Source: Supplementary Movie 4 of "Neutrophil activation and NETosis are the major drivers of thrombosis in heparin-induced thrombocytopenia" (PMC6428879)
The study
HIT is an immune reaction in which IgG antibodies bind complexes of heparin and platelet factor 4. The authors rebuild the condition outside the body: fresh human blood is incubated with antibody plus heparin (0.5 U/ml) at 37 °C, then perfused through microchannels coated with von Willebrand factor at arteriole shear stress (67 dyne/cm2), and they examine what is deposited there.

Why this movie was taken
It is a control for the identity of the green signal. Green is Sytox green, a nucleic acid stain used here for extracellular DNA. Single panel, widefield fluorescence of a microchannel. The printed label reads "DNA" in the first frame and "DNA plus DNase I" in the last; DNase I is an enzyme that digests DNA. Not stated for this movie: whether the antibody was patient HIT IgG or the HIT-like monoclonal KKO, the DNase I dose, flow direction, frame interval and scale. No clock or scale bar is visible in the two frames seen.

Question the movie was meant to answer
Does the Sytox green signal respond to DNase I, and if so how, where and how quickly?

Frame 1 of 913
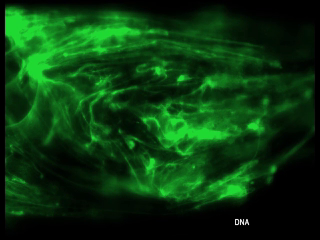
The channel holds a mature deposit of extracellular DNA, most likely neutrophil extracellular traps (NETs) left by blood perfused over von Willebrand factor. From other work, IgG bound to platelet factor 4–heparin complexes activates platelets and neutrophils through the Fc receptor FcγRIIa. Stimulated neutrophils can then decondense and expel their chromatin, a histone-bearing polyanion that binds platelet factor 4, platelets and von Willebrand factor. Sytox green barely enters intact cells, so it reports released DNA plus the nuclei of dead or leaky cells; platelets, fibrin and neutrophil bodies are not labelled here.

The label reads only "DNA", so this is the state before digestion. The DNA is a connected mesh: long, near-parallel bundles run along the channel, probably drawn out by shear, while fibres fan from dense knots and thin curved strands span dark gaps as if under tension. Some knots and compact spots may be clumped chromatin or residual nuclei.

DNase I cuts the DNA backbone, so it tests whether DNA carries this signal and whether DNA holds the mesh together. If so, exposed fibres should probably fail early, and dense knots, shielded by packing and bound protein, should last longer. A single frame cannot show whether the mesh is stable.

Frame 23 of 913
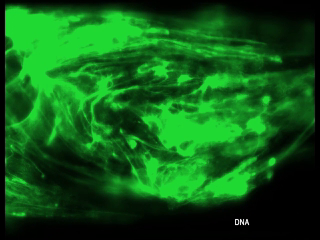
The DNA mesh holds together before digestion: the anchoring knots, long flow-aligned bundles and curved strands between them persist in nearly the same arrangement. The label still reads only "DNA", so this is the undigested baseline. It supports a deposit that is attached at many points and load-bearing, probably through chromatin entanglement and bound platelet factor 4, von Willebrand factor or platelets, none of which is visible here.

The stronger Sytox signal is not evidence of new DNA release: it rises, falls and rises again across the whole deposit at once, most likely from exposure or display changes, and the brightest knots saturate. Brightness alone is therefore a poor measure of digestion in this movie; loss of fibres or connections will be safer evidence.

Along the outer margin, a thin trailing fibre is no longer distinct and neighbouring strands sit slightly differently. Loosely held edges may be flexing in flow, although a small focus shift could look the same.

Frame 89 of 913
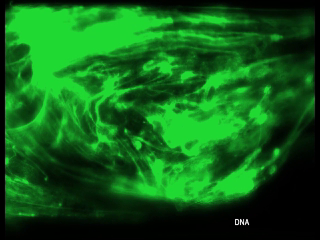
The undigested DNA mesh is behaving like an elastic, tethered network. Its likely downstream end swings sideways and returns more than once, while the large anchoring knot and the fibres fanning from it hold almost the same arrangement. In this frame the long bundles' free tip lies closer to the channel edge, the neighbouring strand is angled outward, and a thin tether to a small knot is drawn straight. One compact knot now resolves as two, but they merge and separate as the mesh swings, so this is not fragmentation.

Changing drag, perhaps from unsteady or switched flow, probably bends the mesh against its attachments, and DNA fibres recoil when the load changes. Flow direction and rate are not shown. Unequal movement within the deposit rules out stage drift alone and strengthens the earlier reading of flexing edges, though focus also varies. No connection is clearly lost, so motion or a newly visible gap alone should not be read as DNase I action.

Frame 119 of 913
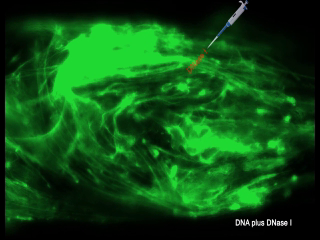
The DNA mesh enters the DNase I phase displaced but connected. The label and a pipette graphic now mark the addition of enzyme. Just as this phase opens, the knot, its fanning fibres, the forked strands and the looped central mass all shift in one step toward the free end, by about 5% of the field's length, and away from the margin beside the knot. The strands in the opposite, near-margin corner behind the knot hardly move. The mesh itself was therefore carried forward and the web between it and that corner drawn out; a shift of the whole view cannot explain it. Time was probably cut here, perhaps with an interruption of flow while the perfusate was changed, so the step need not be an enzyme effect. The Sytox signal falls across the deposit at the same moment, which cannot be read as DNA loss, and then partly climbs back.

The free end has swung back relative to the knot, with its long bundles angled toward the channel's midline, as expected of changed drag on a tethered mesh. After the step everything holds still.

A delay in digestion is plausible: DNase I must arrive and penetrate, and bundles hold many DNA strands, so early cuts could accumulate without breaking one. Bound platelet factor 4 and histones may also shield DNA. The unknown frame interval leaves any delay unmeasured.

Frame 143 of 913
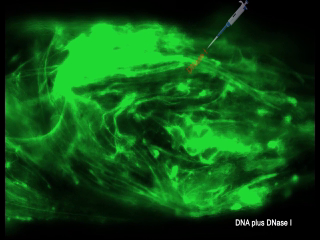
The DNA mesh is still intact under DNase I: no bundle or knot-to-knot connection has parted. The knot, its fan of fibres, the forked central strands and the looped central mass keep their positions, and even the small knots near the free end, which swung freely before, hardly move. The load on the mesh was therefore steady, and it did not stretch measurably.

The Sytox signal is also level. Neither the fine DNA between the fibres nor the haze near the free end and the central mass thins appreciably, so there is no sign yet that loosely packed DNA is being removed first. Either too few cuts have accumulated to release stained DNA, or the enzyme has not fully arrived or penetrated; this interval cannot separate the two.

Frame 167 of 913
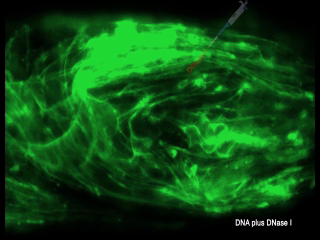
The DNA mesh still holds under DNase I, with no bundle or tether clearly severed, but it has advanced another small step toward the free end. The knot, its fan, the forked strands and the looped mass move together in one abrupt step, mostly lengthwise along the channel, then stay almost still. The near-margin corner behind the knot shifts the same way but only about two-thirds as far, and focus changes at the same moment. Most of the step is therefore a stage move or cut, while the remainder is real advance of the body away from that corner. The clump along the margin opposite the knot moves farthest, so the mesh also flexed.

Strands now resolve inside the knot, so it is at least partly bundled fibres rather than one solid mass. Its weaker saturation came with the step and does not show DNA loss; the Sytox signal then creeps up again. Any cuts so far are probably too few to break multistranded bundles, or the enzyme has not fully penetrated.

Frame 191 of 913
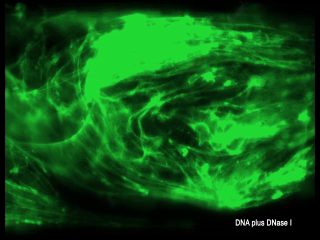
The DNA mesh is still connected under DNase I, but it is being drawn out rather than simply swinging. The knot, forked central strands and looped mass slide together along the channel toward the free end, quickly within the first eight or so frames and then only slowly, while the strands in the opposite, near-margin corner behind the knot hardly move. That difference rules out stage drift alone. Between the two groups, the curved border below the knot lengthens into a smoother arc, as if loaded as a tether.

The free end moves most, and mainly sideways: its long bundles and outlying knots swing back toward the knot's side of the channel. The knot and the fan-shaped clump on the opposite margin travel about equally far along the channel, and the central mass somewhat less, so the strain is concentrated in the web behind the knot.

Accumulating DNase I cuts could let entangled fibres slip before any bundle breaks, but the suddenness of the slide and the brief loss of focus with it fit a change in drag at least as well. No main connection has clearly parted. The late Sytox rise is deposit-wide and abrupt, so it reports neither DNA release nor resistance to digestion.

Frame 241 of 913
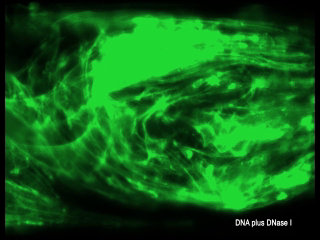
The rear of the DNA mesh is now giving way under load. The anchoring knot and forked central strands creep steadily toward the free end, then the web behind the knot rearranges abruptly late in the interval. Fine strands that crossed this web are no longer distinct, bunched fibres appear nearer the knot from the field's edge, and the sharp curved border below it becomes a broader, blurred fan. The near-margin corner still hardly moves, so deformation is concentrated between it and the knot.

The knot now travels farther than the outlying knots and central mass ahead of it, so the earlier stretching of the free end does not continue, and the "anchor" is not firmly fixed. DNase I has probably cut enough strands in this thin, exposed web for entanglements to slip, although changed drag could do the same. Focus softens here, so vanished strands are not proof of cutting. The dense bundles and main knots persist, and the brighter Sytox signal is not informative.

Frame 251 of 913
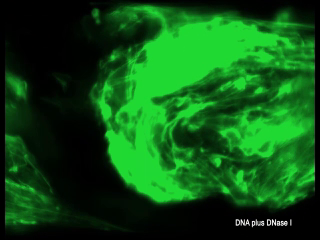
The DNA mesh has torn apart: the rear web holding it against flow has failed, leaving a wide, nearly signal-free gap behind the knot. The web first draws out into straight, thin strands as the knot slides toward the free end. It then parts abruptly, and its attached remains snap forward into a dense, rounded rim. That rim's intense Sytox signal most likely reports recoiled DNA, not new release. The knot advances well over the distance moved by the central mass, which travels a little under a tenth of the field's length, so the body also shortens as rear tension is lost.

The near-margin corner and a small wisp in the gap stay put, probably as remnants bound to the surface. The true anchorage therefore lay behind the knot, correcting my early name for it.

DNase I may have thinned the web until drag broke the remaining strands, which fits the stepwise stretching since the enzyme phase began. Drag alone is a real alternative: in the companion whole-blood movie that ends on this same deposit, spanning DNA strands part and recoil into rounded ends before any enzyme. Tearing with recoil is thus not specific to DNase I. The dense body survives, so this is mechanical failure rather than wholesale digestion.

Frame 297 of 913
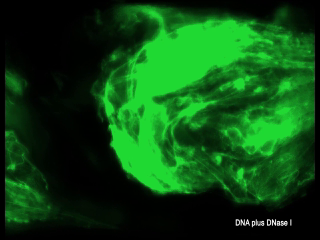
After the tear, the DNA body comes to rest: the knot, forked strands and central mass hardly travel, so other attachments now carry the load. One candidate is the curved strand that still runs from the body to the upper margin; others may lie beyond the field. The torn rim keeps tightening slowly, its lower corner drawing in and becoming rounder, as expected of tangled chromatin relaxing after its tether fails.

The sparsest DNA is fading. The small wisp in the gap nearly disappears, the remnant corner's trailing fibre shortens and dims, and its edge retracts; a small knot beside the upper strands also loses its signal, and the long bundles toward the free end thin. The fan-shaped clump ahead of the rim loses about a third of its signal in place, whereas the surface-bound remnant loses only a few percent. Such unevenness is hard to produce with exposure or bleaching alone and fits DNase I reaching loose, exposed DNA first, although focus could contribute. The rim and knot are saturated, so losses inside them would be hidden.

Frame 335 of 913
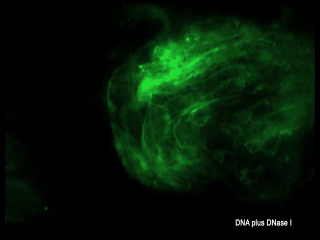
The torn DNA body has lost a large share of its exposed DNA, and the loss appears in one abrupt step early in the interval. It is strikingly uneven. The surface-bound remnant, the fan-shaped clump and the curved strand to the upper margin keep only about a fifth of their Sytox signal or less, while parts of the interior beside the forked strands keep half or more. A compact spot in the remnant, below saturation, stands out from its surroundings nearly as strongly as before. Lower exposure or altered display would dim neighbouring DNA alike, so neither explains this by itself. Most likely time was cut from the recording and DNase I removed thin, accessible DNA meanwhile, sparing compact chromatin or a residual nucleus; a focus change and less haze may add to the effect.

After the step, the knot, curved strands and rounded rim keep their positions, and the signal falls slowly, by about a seventh.

With most saturation gone, the knot proves to be a thick sheaf of roughly parallel fibres, with the densest DNA at its rear end. The rim is a looser weave, much weaker than the knot, so it may already have lost DNA, or my earlier view of it as densely packed was overstated. The corner's trailing fibre is no longer visible.

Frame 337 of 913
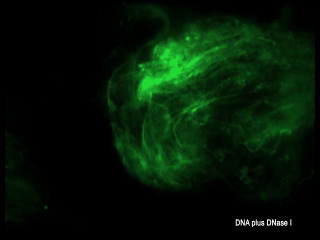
The torn DNA body did not visibly change over these two frames: the sheaf-like knot, the forked and curved strands, the rounded rim and the looped central mass all keep their connections. The body and the surface-bound remnant across the gap shift by about the same tiny amount, so this is most likely stage or focus jitter rather than flow moving the mesh.

The steady Sytox signal shows that DNA is now being lost far more slowly than the earlier sudden drop would imply if it had happened in real time. That supports skipped recording time behind the drop. Any cutting now is too slow, or too well buffered by many parallel strands, to show over so short an interval.

One correction: saturation is reduced but not gone, because the knot's densest core is still uniformly bright, so DNA loss there could remain hidden.

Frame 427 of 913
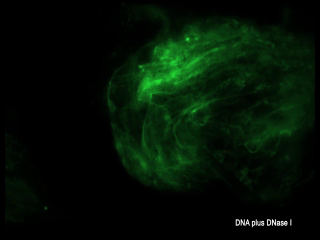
The DNA body is losing Sytox signal gradually while its architecture stays in place, a different pattern from the earlier abrupt steps. The fade runs steadily through the interval: the knot's uniformly bright core shrinks and resolves into separate fibres, and the curved strands, rim and central mass dim with it. The surface-bound remnant also thins at its upper edge.

DNase I may now be trimming many strands within each bundle, releasing stained fragments while enough strands remain to keep the connections. Neither the forked nor the curved strands part, and the body neither slides nor recoils, so it is probably under little load since the tear.

Photobleaching or dye loss would also dim dense and sparse DNA together. However, compact spots beside the upper strands and in the remnant keep their signal better than the fibres, which hints at selective loss from accessible DNA, with tightly packed chromatin or nuclei protected. Focus could contribute, so digestion here is plausible but not established.

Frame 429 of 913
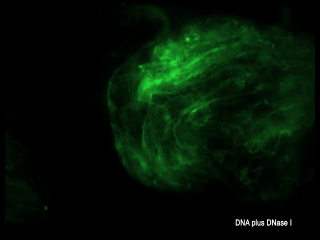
The DNA body did not visibly change over these two frames: the sheaf-like knot, the thin strands running from its rear corner, the forked and curved strands and the rounded rim all keep their positions and connections, as does the surface-bound remnant across the gap. Even single thin strands neither part nor slacken, which fits a network under little load since the tear.

The Sytox signal steps up by about 7%, in dense sheaf, loose rim and remote remnant alike. DNA release or dye uptake would not raise them all in the same proportion at once, so this is most likely an exposure change or a join in the recording. It does not mean that DNA was added or that digestion has stopped. It also warns that small uniform changes in brightness here carry no biological information, so this pair cannot separate digestion from photobleaching.

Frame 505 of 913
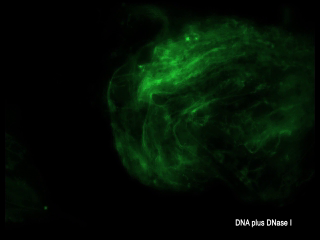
The DNA body keeps losing Sytox signal slowly and steadily while its framework stays put, so the gradual fade has resumed after the small upward step. The knot loses nearly a fifth of its signal, its bright core breaking up further into separate parallel fibres. The forked strands, the curved strands, the rim and the central mass fade with it, and the haze between fibres thins. No strand clearly parts, and even the thin ones hanging from the knot's rear corner neither slacken nor recoil, which fits a network under little load.

The pair of compact spots beside the upper strands again holds its signal while the neighbouring fibres dim. The dimmer of the pair and the compact spot in the surface-bound remnant are below saturation, so clipping is not hiding a loss there. This repeat strengthens the idea that DNase I is trimming accessible DNA within bundles and sparing tightly packed chromatin or nuclei. Photobleaching should have dimmed the spots as well, although slightly sharper focus could offset that. No front moves inward, so any cutting is spread through the bundles.

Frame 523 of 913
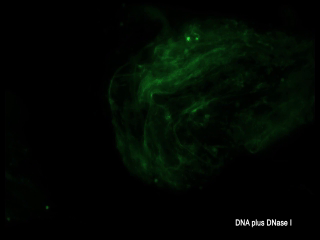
DNase I has now probably removed a whole region of the deposit. The fan-shaped clump and small knots along the lower margin ahead of the rim, already faint, are gone, and the central mass beside them ends in a smooth, oblique edge where looped strands used to hang. Apart from a slight earlier dip, the loss comes in one abrupt step, so either weakened chromatin tore off and was swept away, or time was cut from the recording; no fragment is seen leaving.

The surviving knot, curved strands and rim keep their positions but lose about half of their Sytox signal in the same step, and the surface-bound remnant's fibres also fade. The compact spots beside the upper strands and in the remnant stay as bright or stand out more. Some of these spots are well below saturation, so lower exposure or photobleaching should have dimmed them too. Sharper focus may help them, but cannot account for the missing clump. Selective loss of accessible DNA is the better explanation, with the spots probably condensed chromatin or nuclei. The sheaf-like knot still holds, probably through its many parallel strands.

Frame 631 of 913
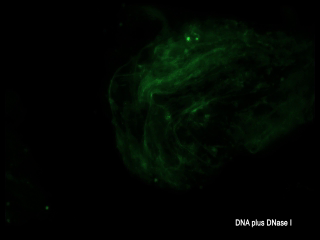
The surviving DNA body stays in place and loses only a little more Sytox signal, most noticeably in the sheaf-like knot and in the diffuse DNA of the central mass and the surface-bound remnant. The forked and curved strands, the rim and even the thin strands below the knot stay connected. The newly exposed oblique edge of the central mass neither frays nor retreats, so DNA is not being visibly eroded from that border. This fits the missing clump having detached as a piece, or time having been cut from the recording, better than steady digestion from the edge.

The paired compact spots above the knot and those in the remnant hold their signal, which again fits condensed chromatin or nuclei resisting DNase I. The remaining fibres may be partly shielded by histones and bound platelet factor 4, or enzyme may be running low, but neither is shown. Such slight dimming could also be photobleaching, so this interval adds little evidence for digestion.

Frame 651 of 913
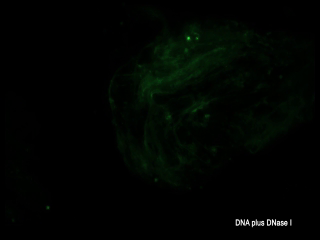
The DNA body loses about 40% of the Sytox signal from its fibres in one step, while its framework stays in place. Signal is level for most of the interval, then falls within the last few frames in the sheaf-like knot, curved and forked strands, rim and central mass together. DNase I acting continuously would not pause and then dim the whole deposit at once, so this is an exposure change or, more likely, time cut from the recording.

The compact spots respond unequally. The brightest one in the surface-bound remnant does not dim, although it is well below saturation, and the brighter of the pair above the knot dims little, but its dimmer neighbour loses almost as much as the fibres. An exposure change alone would not leave the remnant's spot untouched, so unseen digestion of accessible DNA during a gap is favoured, with some condensed chromatin or nuclei spared and some already vulnerable. A small spot in the remnant also sits slightly differently while the main body does not, which weakly supports skipped time.

Brightened, the frame still shows the knot, the strands below it and the rim connected. DNA has probably thinned within bundles without releasing the network, so low signal here does not mean the scaffold is gone.

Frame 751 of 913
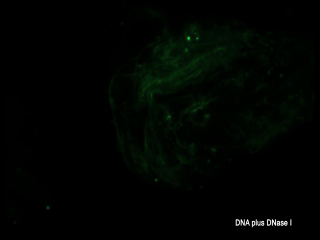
The DNA body keeps its overall framework while its thinner parts come apart, a pattern that probably reflects DNase I working on few-stranded, exposed chromatin. The fine curved strand below the forked strands breaks up into separate dots, a thin thread near the rim is no longer distinct, and the central mass becomes patchier. Most of this happens within a few frames early in the interval; the new pattern then persists. So either weakened strands failed together or some time is missing there. The sheaf-like knot and the outer border strand stay connected and hardly move, so many parallel fibres still buffer the cuts.

The fibres' Sytox signal ends only slightly lower, after a dip and then a deposit-wide upward step that is most likely an exposure change. The paired compact spots hold their signal, and small spots toward the free end stand out more as the DNA around them thins. This fits condensed chromatin or nuclei resisting digestion. Photobleaching could dim fibres but would not readily fragment one strand in place, although a small focus shift could make it look beaded. A small spot in the surface-bound remnant again shifts alone, perhaps because its tether has loosened.

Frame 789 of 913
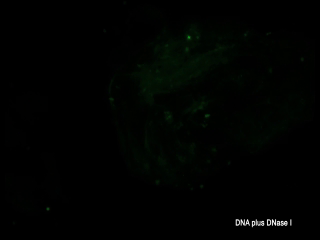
DNase I has probably now stripped much of the remaining fibrous DNA and begun to erode some of the compact chromatin too. The Sytox pattern is almost unchanged for most of the interval, then roughly halves in the fibres in one step near the end, so time was probably cut from the recording and the rate cannot be read.

The loss is uneven. The curved strand and the loop below the forked strands are reduced to dots, most of the upper border strand disappears, and the strands hanging from the knot's rear corner are barely traceable. The pair of compact spots above the knot, which had resisted until now, also dims: the brighter one loses over a third of its signal and its neighbour about two-thirds. The spot in the surface-bound remnant barely changes, and spots beside the forked strands and on the lower border become stronger. Uniformly lower exposure would not do this. Compact DNA is therefore of more than one kind, some probably better condensed or protected than the rest, although refocusing may explain spots that brighten and the softer look of the knot's fibres.

The rim keeps its outline despite these losses and does not recoil. Surface attachment, low load or unlabelled material such as platelets, von Willebrand factor or fibrin may hold it, so many parallel DNA strands are no longer the only likely support.

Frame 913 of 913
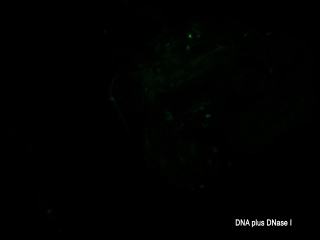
DNase I has probably finished breaking down the rear of the rim. The fibres thin first: within the first few frames the sheaf-like knot loses about a third of its signal and opens into separate, patchy strands, and the surface-bound remnant's fibres all but vanish. Little then changes until the very last step, when the rim's rear lower web and a compact spot on its border disappear together and the remnant's surviving spot dims. The outer border strand, which had run down to the rim, now ends partway and slants toward the body, as expected of a cut tether swinging free. Bleaching would not move it, although compression of very faint signal may exaggerate the blank area. So sudden a change at the end probably follows skipped time.

This revises my suggestion that unlabelled material might hold the rim, since residual DNA was evidently still tethering its rear. Most compact spots persist, but one toward the free end is also lost, so they are not all permanently anchored.

Overall, the movie supports DNA as the source of most Sytox signal: exposed fibres go first, while dense bundles and much compact chromatin outlast them. Digestion is incomplete, its rate cannot be measured, and this movie contains no enzyme-free run of matched length.

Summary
The deposit behaves as a tethered, load-bearing network of extracellular DNA, most likely neutrophil extracellular traps. Other work shows that complexes of platelet factor 4 and antibody can drive neutrophils to release chromatin through FcγRIIA (PMC12018223), but this movie does not show release. The companion whole-blood movie ends on this same deposit, so it was laid down from whole blood. No clock is given, so times are frame numbers.

Before enzyme (frames 1–89), the network flexes and swings back without clear breakage. As the DNase I phase opens (frames 91–93), the body has shifted toward the free end while the near-margin corner has not, and the web between them is drawn out further by frames 145 and 191. By frame 241 the rear web is deforming, and by 251 it has torn; the torn edge recoils into a rounded rim. At frames 297–299 exposed DNA loses most of its signal in one step, while a compact spot beside it is spared. Fibres then fade slowly to frame 505. By 523 the clump along the lower margin is gone and fibres halve again. Further uneven drops follow near 651 and 789, fine strands become dots from about 667, and at the last step the rim's rear web is lost. A faint sheaf and many compact spots remain, so digestion is incomplete.

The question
The Sytox signal does respond after DNase I, and most of it is lost. The network holds at first (to about frame 235), tears at its thin rear web (241–251), then loses DNA selectively: margins and surface-bound fibres first (by 299), a marginal clump (523), fine strands (667–789) and part of the rim (913). Thick bundles and compact spots last longest. The best evidence is uneven loss: at 299 and 523 fibres lose half to four-fifths of their signal while unsaturated compact spots beside them do not, which exposure or bleaching alone would not produce. Strands breaking into dots and a freed tether agree. DNA is therefore very probably the source of most of the signal. The rate cannot be given, because the largest losses fall at apparent cuts. The companion whole-blood movie shows no comparable lasting loss without enzyme, but its deposit was still growing, so it is an imperfect control; bleaching may add to the slow fade and drag to the tear.

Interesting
1. Limited cutting may destabilise the deposit mechanically. The web stretches in steps and tears by frame 251 while most DNA remains, so partial DNase I treatment could release large pieces. The tear is certain, but its cause is open: in the companion movie, DNA strands part and recoil with no enzyme. Test by perfusing with active or heat-inactivated enzyme at matched flow and collecting fragments downstream.

2. Many compact spots outlast fibres, but not equally. The pair above the sheaf holds through frame 631, then its dimmer member weakens at 651 and both at 789, while the spot in the surface-bound remnant persists until the last step. They could be condensed nuclei of dead cells, or dense chromatin clumps of differing protection. Test by staining for lamin, citrullinated histone H3 and neutrophil elastase, with unsaturated high-resolution imaging.

3. The sheaf of parallel fibres is weakened but still present at frame 913. Many strands may simply buffer the cuts, or bound platelet factor 4 and antibody may shield the DNA; other work reports that platelet factor 4 compacts these traps and makes them resist nucleases, and that the HIT-like antibody KKO adds to this (PMC10721321). My confidence in shielding is low. Test by comparing digestion with and without platelet factor 4 and antibody, while measuring bundle thickness.

